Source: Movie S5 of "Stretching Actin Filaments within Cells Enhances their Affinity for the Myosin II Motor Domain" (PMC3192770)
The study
The authors express GFP-tagged myosin II motor domain (S1) in living Dictyostelium discoideum cells and ask where in the cell it binds actin filaments, and whether mechanical force on the cell cortex affects this. Wild-type S1 binds actin only weakly when ATP is present, so they use mutants with higher actin affinity.

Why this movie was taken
It tests an external mechanical stimulus. Part of a wild-type cell is sucked into a glass micropipette (inner diameter 3 µm; the methods give a suction pressure of 2.5 kPa). The cell co-expresses GFP-L596S S1 (green, high-affinity mutant motor domain) and mCherry-actin (red, actin). Live confocal imaging. Three stacked panels show the same field: top, transmitted-light view, with the pipette at the right (layout read from the frames); middle, GFP; bottom, mCherry. Playback is 50× real speed; the frame interval is not stated, and no clock or scale bar is visible in the first and last frames.

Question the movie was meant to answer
How are the motor-domain probe and actin distributed in the cell before, during and after local aspiration, and do the two signals behave alike or differently over time?

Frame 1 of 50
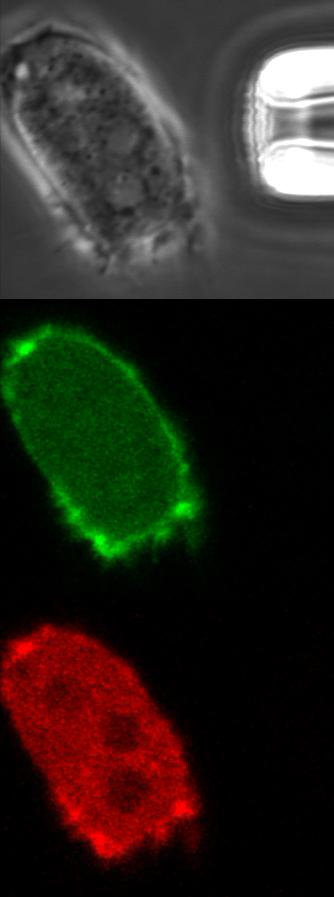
This Dictyostelium cell is held in shape by its cortex, a thin actin network beneath the membrane that myosin II normally puts under tension and that is remodelled as filaments assemble and disassemble. GFP-L596S S1 is a motor head without the tail needed to build bipolar filaments, so it should report where actin offers favourable binding sites rather than where myosin II filaments gather. mCherry-actin reports total actin, both soluble subunits and filaments. Suction will pull and bend the cortex locally. If the probe rises there without a matching rise in actin, the filaments have probably become better binding partners; a parallel rise could simply mean more filaments.

For now the cell is at its unaspirated baseline, clear of the pipette. S1 already outlines the cortex above a dimmer cytoplasmic pool, and is strongest at the ragged, spiky end and in a patch at the opposite end. Actin is enriched at these same places, but its large cytoplasmic pool masks most of the cortical rim. Rounded regions that exclude actin but not obviously S1 are probably nuclei. The ragged end could be a retracting tail or a ruffling front; one frame cannot show which.

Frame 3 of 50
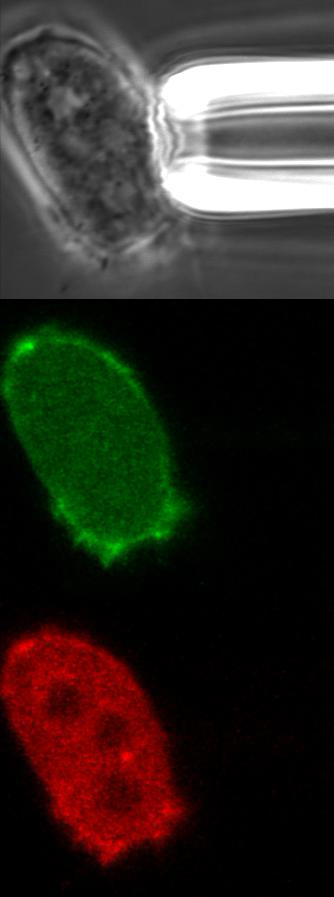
The cortex loses S1 where the pipette arrives: between frames 2 and 3 the glass reaches the cell's flank, and the S1 rim there falls from about 1.7 times the neighbouring cytoplasm to nearly its level, while actin dips only slightly. The rim along the rest of the cell fades more modestly. Contact therefore does not recruit S1; it coincides with local loss. Pushing may relax or disturb the cortex and remove favourable binding sites, but it could also tilt the membrane in the optical slice and blur a thin rim.

Suction has not yet drawn the cell in. The flank is slightly flattened against the glass, and neither S1 nor actin forms a lobe in the mouth. Faint curved lines there are probably the glass rim.

The patches at both ends weaken in both signals, which fits ordinary turnover or the same change of slice as the cell is pushed.

A small actin spot, nearly twice the cytoplasmic level, appears inside the cell while S1 there stays at background. It may be a brief assembly on a vesicle or at the substrate. Local actin enrichment therefore does not by itself guarantee S1 enrichment.

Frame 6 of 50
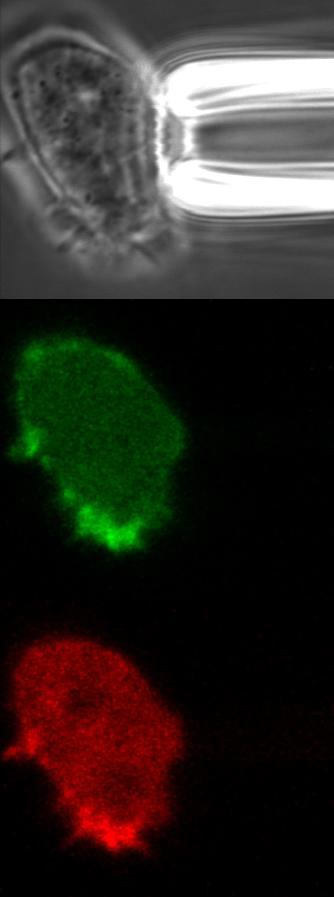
The cell begins to yield to suction and at the same time dims its S1 rim all round. The flank in the mouth bulges abruptly by frame 5 into a blunt dome, then advances slowly. S1 on this dome is only a faint rim, and along the free cortex it falls from about 1.5 to 1.3 times cytoplasm, while the actin edge hardly changes. Strain, pushing or cell shortening could have removed favourable binding sites; a more sloping cell edge in the slice may add to the fading. Actin brightens briefly just inside the dome at frame 5, then fades, so neither signal accumulates stably there.

Elsewhere actin is reorganized strongly. S1 and actin intensify together at the ragged end, and a small projection rich in both grows from the side opposite the pipette, leaving a concave stretch between them. This parallel rise is most simply explained by more filaments offering more binding sites. The cell shortens, so the ragged end could be a contracting tail, though ruffling remains possible.

The internal actin spot vanished by frame 4, consistent with a brief assembly.

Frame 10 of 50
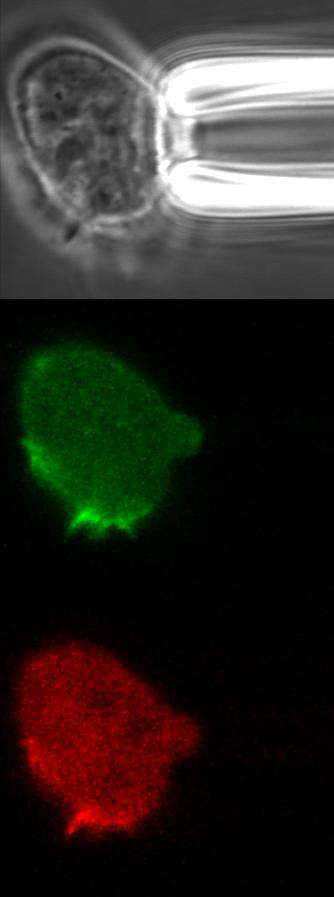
Suction is now clearly deforming the cell: the flank in the pipette mouth grows from a blunt dome into a rounded lobe with a neck by frame 9, then lengthens only slightly. The pressure is probably overcoming cortical tension there and driving cytoplasm in, while the resisting cortex stretches over the tip and bends sharply at the neck.

S1 traces the lobe as a thin rim just above its cytoplasmic level, and actin fills it diffusely with no clear cap. This rim is no brighter than S1 on the free cortex and far weaker than at the ragged end, so it is not yet evidence for binding to stretched filaments. Actin's large soluble pool could hide a similarly thin layer.

Elsewhere, the projection opposite the pipette retracts into a flat cortical patch, the concave stretch fills out and the ragged end shortens, so the cell rounds up. S1 and actin stay enriched together at both sites, as expected if filament density sets binding there. The shortening favours a retracting end over an advancing ruffle.

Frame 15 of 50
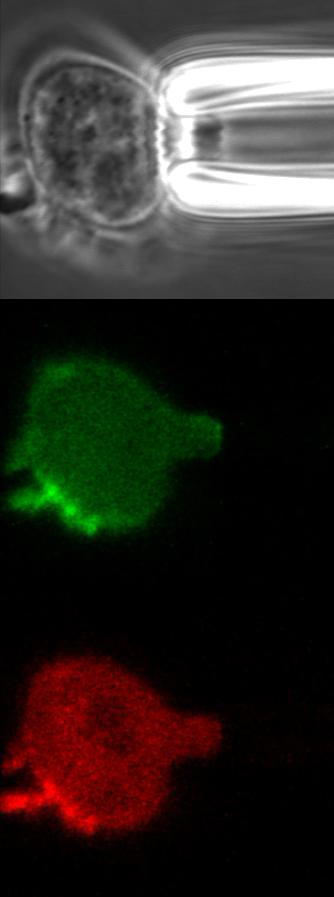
The cortex is still yielding to suction: the lobe creeps steadily deeper into the pipette instead of stalling, so tension has not yet balanced the pressure. The thin S1 rim on the tip fades at frames 12 and 13 and returns as an edge on the blunt tip at frames 14 and 15, no stronger than it was when the lobe formed. Actin remains nearly even through the lobe. S1 binding at the tip is therefore weak and intermittent so far.

Away from the pipette, the ragged zone shifts toward the side opposite the mouth, and by frame 14 it sends out finger-like projections that reach the edge of the recorded field by frame 15. This corrects my retracting-tail reading: at least part of this region is now protruding, probably by new actin assembly.

The two signals part there. At frame 14 the outer projection carries almost as much actin as its base but only about a fifth of the S1. By frame 15 S1 has more than doubled in it while actin has barely changed. New protrusive filaments could start as poor partners and improve, or S1 could lag behind assembly.

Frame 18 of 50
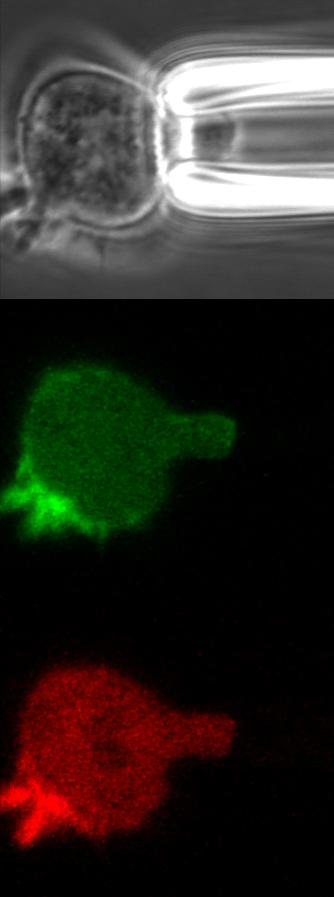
The aspirated cortex keeps yielding: the lobe slides further into the pipette with each frame, so tension and the cortical network still do not balance the suction. S1 persists as a weak edge at the tip and patchily along the sides, while actin stays almost even across the lobe. The edge stands out from the thin lobe but is no brighter than S1 on the free cortex, so selective binding to strained filaments is not yet shown.

On the far side, S1 fills in the first projection: its level there rises over frames 16 and 17 while actin hardly changes, narrowing the earlier mismatch with the base. This favours a lag or a maturing of filaments over a lasting inability to bind S1, although the outer end leaves the field and a slightly different stretch is seen each time. The cell also builds a second actin-rich projection from the ragged zone, beginning as a small spur and extending outward by frame 18. It again carries less S1 per actin than its base.

A small cortical spot holds both S1 and actin in frames 16 and 17, then disappears. It is probably a brief assembly, possibly endocytic, and shows that S1 can follow actin within about a frame at some sites.

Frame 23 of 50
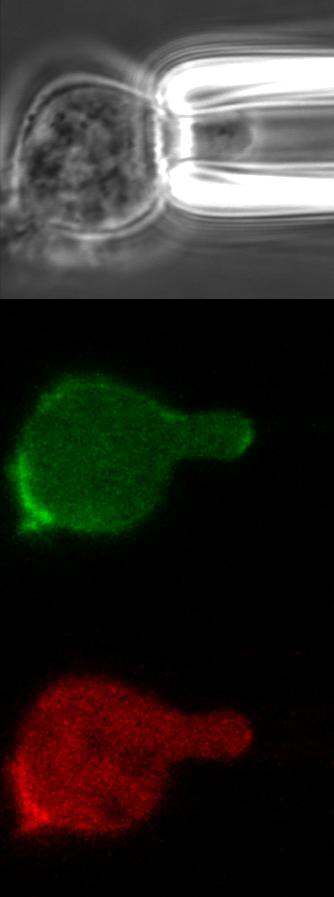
The cell withdraws its far-side projections, and its aspirated cortex then gives way in a step. Between frames 18 and 20 the actin-rich projections collapse into a stubby mass, which then thins into a band along the cortex opposite the pipette. Disassembly of the protrusive filaments, perhaps helped by cortical tension, could explain this, although a focus change may contribute. S1 falls with actin, as expected if its binding sites are lost, but it still outlines the remaining band sharply while actin there fades closer to its cytoplasmic level. This fits S1 preferring cortical filaments, though soluble actin lowers actin's contrast.

The lobe nearly stalls at frames 20 to 22 and then jumps deeper at frame 23, about three times its previous step. S1 builds a crescent at the rounding tip from frame 20 and reaches about 1.5 times cytoplasm by frame 23, for the first time brighter than typical free cortex, whereas actin rises only slightly. The crescent grows while the lobe is held, as expected if resisting tension improves binding, but it survives the jump, and a thin new actin layer is not excluded.

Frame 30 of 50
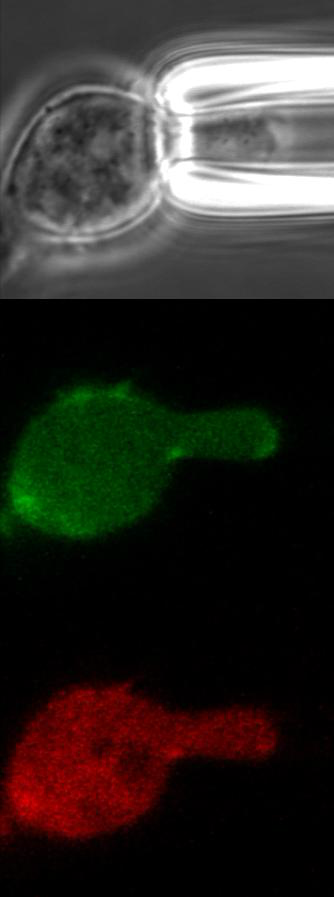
The aspirated cortex is yielding more and more slowly: the lobe advances quickly at frames 25 and 26, then slows almost to a halt by frame 30, so cortical tension is probably coming close to balancing the suction. S1 does not hold its crescent. The tip signal falls at frame 25, is back near cytoplasmic level at frames 26 to 28, and partly returns by frame 30. Actin there shows no matching rise. The tip response is therefore intermittent. Fast stretching may thin the cortex or peel the membrane from it, and binding sites may recover as the advance slows.

At one side of the neck, a small spot of S1 appears by frame 28 and lasts through frame 30, with a weaker actin rise at the same place. This matched rise suggests local filament accumulation where the cortex bends sharply around the glass, although folding could contribute.

Opposite the pipette, the cortical band gathers into a dense cluster of S1 and actin by frame 25, then shrinks and fades in both. Filament turnover explains this, but this end of the cell runs to the edge of the field, so part of the cluster may be out of view. S1 also marks small spikes on the cell body that are faint in actin. They may be thin filament bundles.

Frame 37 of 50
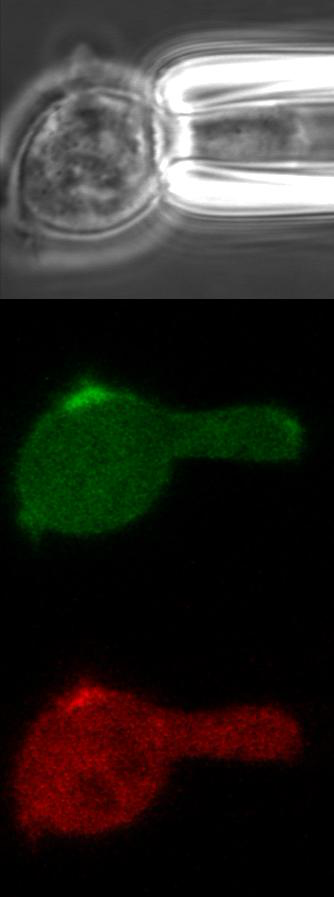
The cell slides further into the pipette in a second burst. The lobe barely lengthens through frame 33, advances abruptly at frame 35, as it did at frame 23, then slows again. The far end is drawn into a tail that runs out of the field until frame 33, pulls in at frames 34 and 35, and the body rounds up. Release of an adhesion there probably freed cortex and cytoplasm to move, although sudden cortical yielding could do the same.

S1 keeps a thin crescent at the tip up to frame 34, nearly loses it during the burst at frames 35 and 36, and begins to regain it at frame 37, still without a clear actin cap. As around frames 26 to 28, the probe is weakest soon after rapid advance, which fits binding to filaments under resisting tension rather than to freshly stretched cortex as such, but two episodes are weak evidence. The neck spot is gone by frame 32.

On the free flank, the cell builds a new cortical patch between frames 35 and 37, with a small bump visible in transmitted light. S1 and actin rise there together, suggesting new filament assembly. S1 far exceeds its tip signal, so strong binding does not require direct aspiration.

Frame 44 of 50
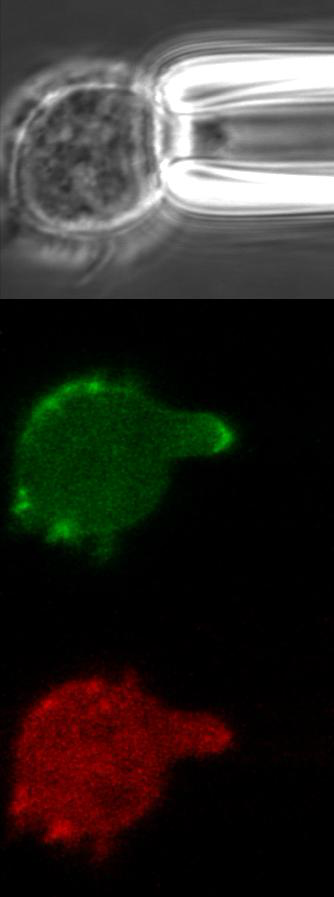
The cell reverses the aspiration: its lobe stops advancing around frame 38, then withdraws at a quickening pace, losing roughly half its length by frame 44. Endogenous myosin II contraction is the likelier cause, since lobes in a similar Dictyostelium assay are described as retracting by contraction of redistributed actomyosin (PMC6449030). Reduced suction followed by elastic recoil would look the same here, as the pressure is not shown.

S1 at the tip brightens slightly by frame 39, jumps at frame 40 as withdrawal gathers pace, and forms a strong cap through frame 44, while actin rises only slightly. This is the clearest divergence at the tip so far, and fits tension improving filament binding. However, the cap grows as the lobe shortens, so compaction of the cortex may contribute, and soluble actin may hide part of an actin rise.

Elsewhere the flank patch spreads into a cortical band, and new projections emerge opposite the mouth and on the other flank. Two of them begin with actin ahead of S1: one at the far end is actin-rich at frame 39 and S1-rich at frame 40, and a faint slender extension gains S1 relative to actin from frames 41 to 44. New protrusive filaments therefore seem to acquire S1 with a delay.

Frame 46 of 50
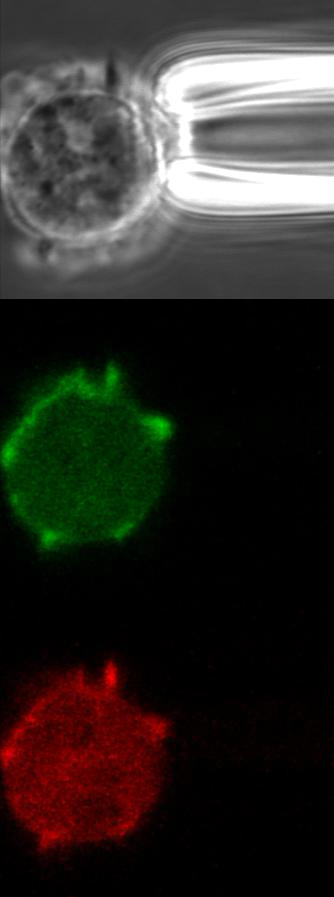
The cell pulls nearly all of its aspirated lobe out of the pipette, leaving a stub at frame 45 and only a small bump by frame 46 as the body rounds up and shifts slightly away. Its S1 rim also returns around the whole free cortex, from about 1.2 to 1.5 times cytoplasm at frame 45, with a smaller rise in the actin edge. The rim that faded on contact and early aspiration is thus largely restored as strain is relieved, although rounding also changes how the edge meets the slice.

The S1 cap does not vanish with the lobe. It condenses from a crescent into a solid knob more than four times cytoplasm at frame 45 and stays bright at frame 46, while actin shows a visible but smaller rise. Shortening probably compacts and folds the cortex there, adding to both signals, so the cap cannot be read as tension alone. S1 still exceeds what this actin rise suggests, perhaps because favourable binding outlasts the stretch.

A slender projection on the nearby flank has the strongest actin in the cell and clear S1, but far less S1 per actin than the cap. Both patterns in one frame argue that filament state, not just quantity, affects S1 binding. The projection's kink at frame 45 may reflect waving during the scan.

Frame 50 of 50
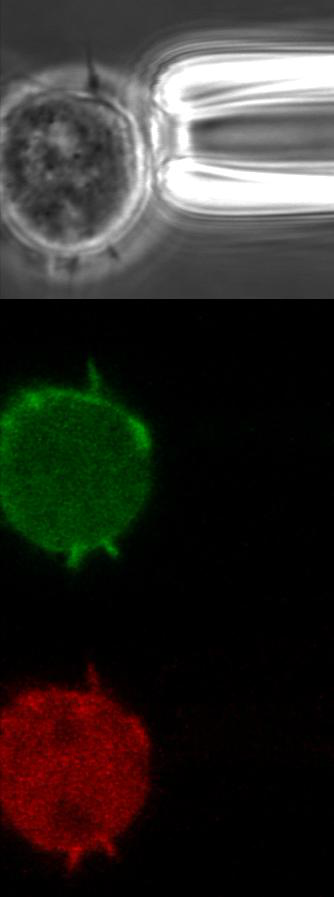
The cell completes its recovery: its cortex absorbs the last bump by about frame 48, and the body rounds up and moves clear of the mouth. S1 spreads from the knob into a flatter, dimmer crescent on the formerly aspirated cortex that is still about twice cytoplasm at frame 50, while actin there falls to a faint edge. Folding therefore cannot easily explain all of the S1 excess. Binding-favourable filaments probably outlast the stretch, or this high-affinity head releases slowly, though soluble actin may still hide a thin layer.

From the slender projection round to the far side, ruffled cortex rises in both signals around frames 47 and 48 and then subsides, consistent with filament turnover. The slender projection lengthens and thins, and its S1 rises relative to actin in almost every frame, ending well above the ratio it started with. This supports S1 arriving on protrusive filaments with a delay, or those filaments becoming better partners as they age, rather than a fixed inability to bind. New spikes on the opposite flank carry both signals by frame 49. An internal actin spot at frame 48 again lacks clear S1.

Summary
The cell resists suction with its cortex, a tensed actin network that yields, turns over and recoils. The frame interval is unknown, so times are frame numbers. At frame 1, S1 rims the cortex and joins actin at both ends. When the pipette touches the flank at frame 3, the S1 rim there nearly disappears, and by frame 10 the rim around the free cortex has faded too, with little change in actin. A necked lobe forms by frame 9 and creeps inward, with abrupt advances at frames 23 and 35 and near-stalls at frames 20 to 22 and 30 to 33. S1 at the tip is at first no stronger than on free cortex. It forms a crescent at frames 20 to 25, loses it at frames 26 to 28, partly regains it, and loses it again at frames 35 and 36, while actin stays nearly even. Around frame 38 the lobe stops and then withdraws, probably by myosin II contraction, though recoil after reduced suction would look the same. S1 forms a strong cap from frame 40, condenses to a knob at frame 45 and remains a dimmer crescent at frame 50, as the rim around the cell returns. Away from the pipette, the cell builds and dismantles projections and patches, mostly with both signals present.

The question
The movie answers this partly. Before aspiration (frame 1), S1 and actin are enriched at the same sites. On contact and early aspiration S1 leaves much of the cortex while the actin edge changes little; blurring of the edge may contribute. During aspiration (frames 15 to 37) S1 gains only an intermittent tip crescent, at most about 1.5 times cytoplasm, without a clear actin cap. The signals diverge most during withdrawal (frames 40 to 46): S1 at the tip peaks at about four times cytoplasm and actin below twice. By frame 50 S1 lingers where actin is a faint edge. S1 therefore does not simply follow total actin, which fits force favouring its binding. However, the soluble actin pool could hide thin filament layers, the pressure over time is not shown, this is one cell, and no wild-type S1 control appears here.

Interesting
First, S1 peaks at the tip as the lobe withdraws, not while it lengthens. In a similar Dictyostelium assay, actin, myosin II and an actin-binding domain of talin A also increased during lobe retraction, whereas talin B did not (PMC6449030), so compaction alone need not raise every cortical protein. Binding may follow resisting or contractile tension, lag behind stretch, or partly reflect compaction. I am confident of the timing but unsure of the cause. Recording pressure, adding a membrane marker and a filament-specific probe, and repeating in myosin II-null cells would help separate these.

Second, several new projections hold actin before S1: S1 rises relative to actin as each one ages (frames 14 to 17, 39 to 40, 41 to 44 and 46 to 50). S1 may lag behind assembly, or filaments may become better partners as they age or change decoration. I am fairly sure of the order, though some projections leave the field or lie out of focus, and unsure of the cause. Faster imaging with Arp2/3, formin and cofilin markers could test this.

Third, the second burst coincides with the far end pulling in (frames 34 and 35), and a patch of S1 and actin then forms on the free flank by frame 37. The first, at frame 23, follows collapse of the far-side projections. Loss of far-side anchorage might trigger both, but two coincidences are weak evidence. Imaging adhesion at the substrate, or aspirating suspended cells, would test it.

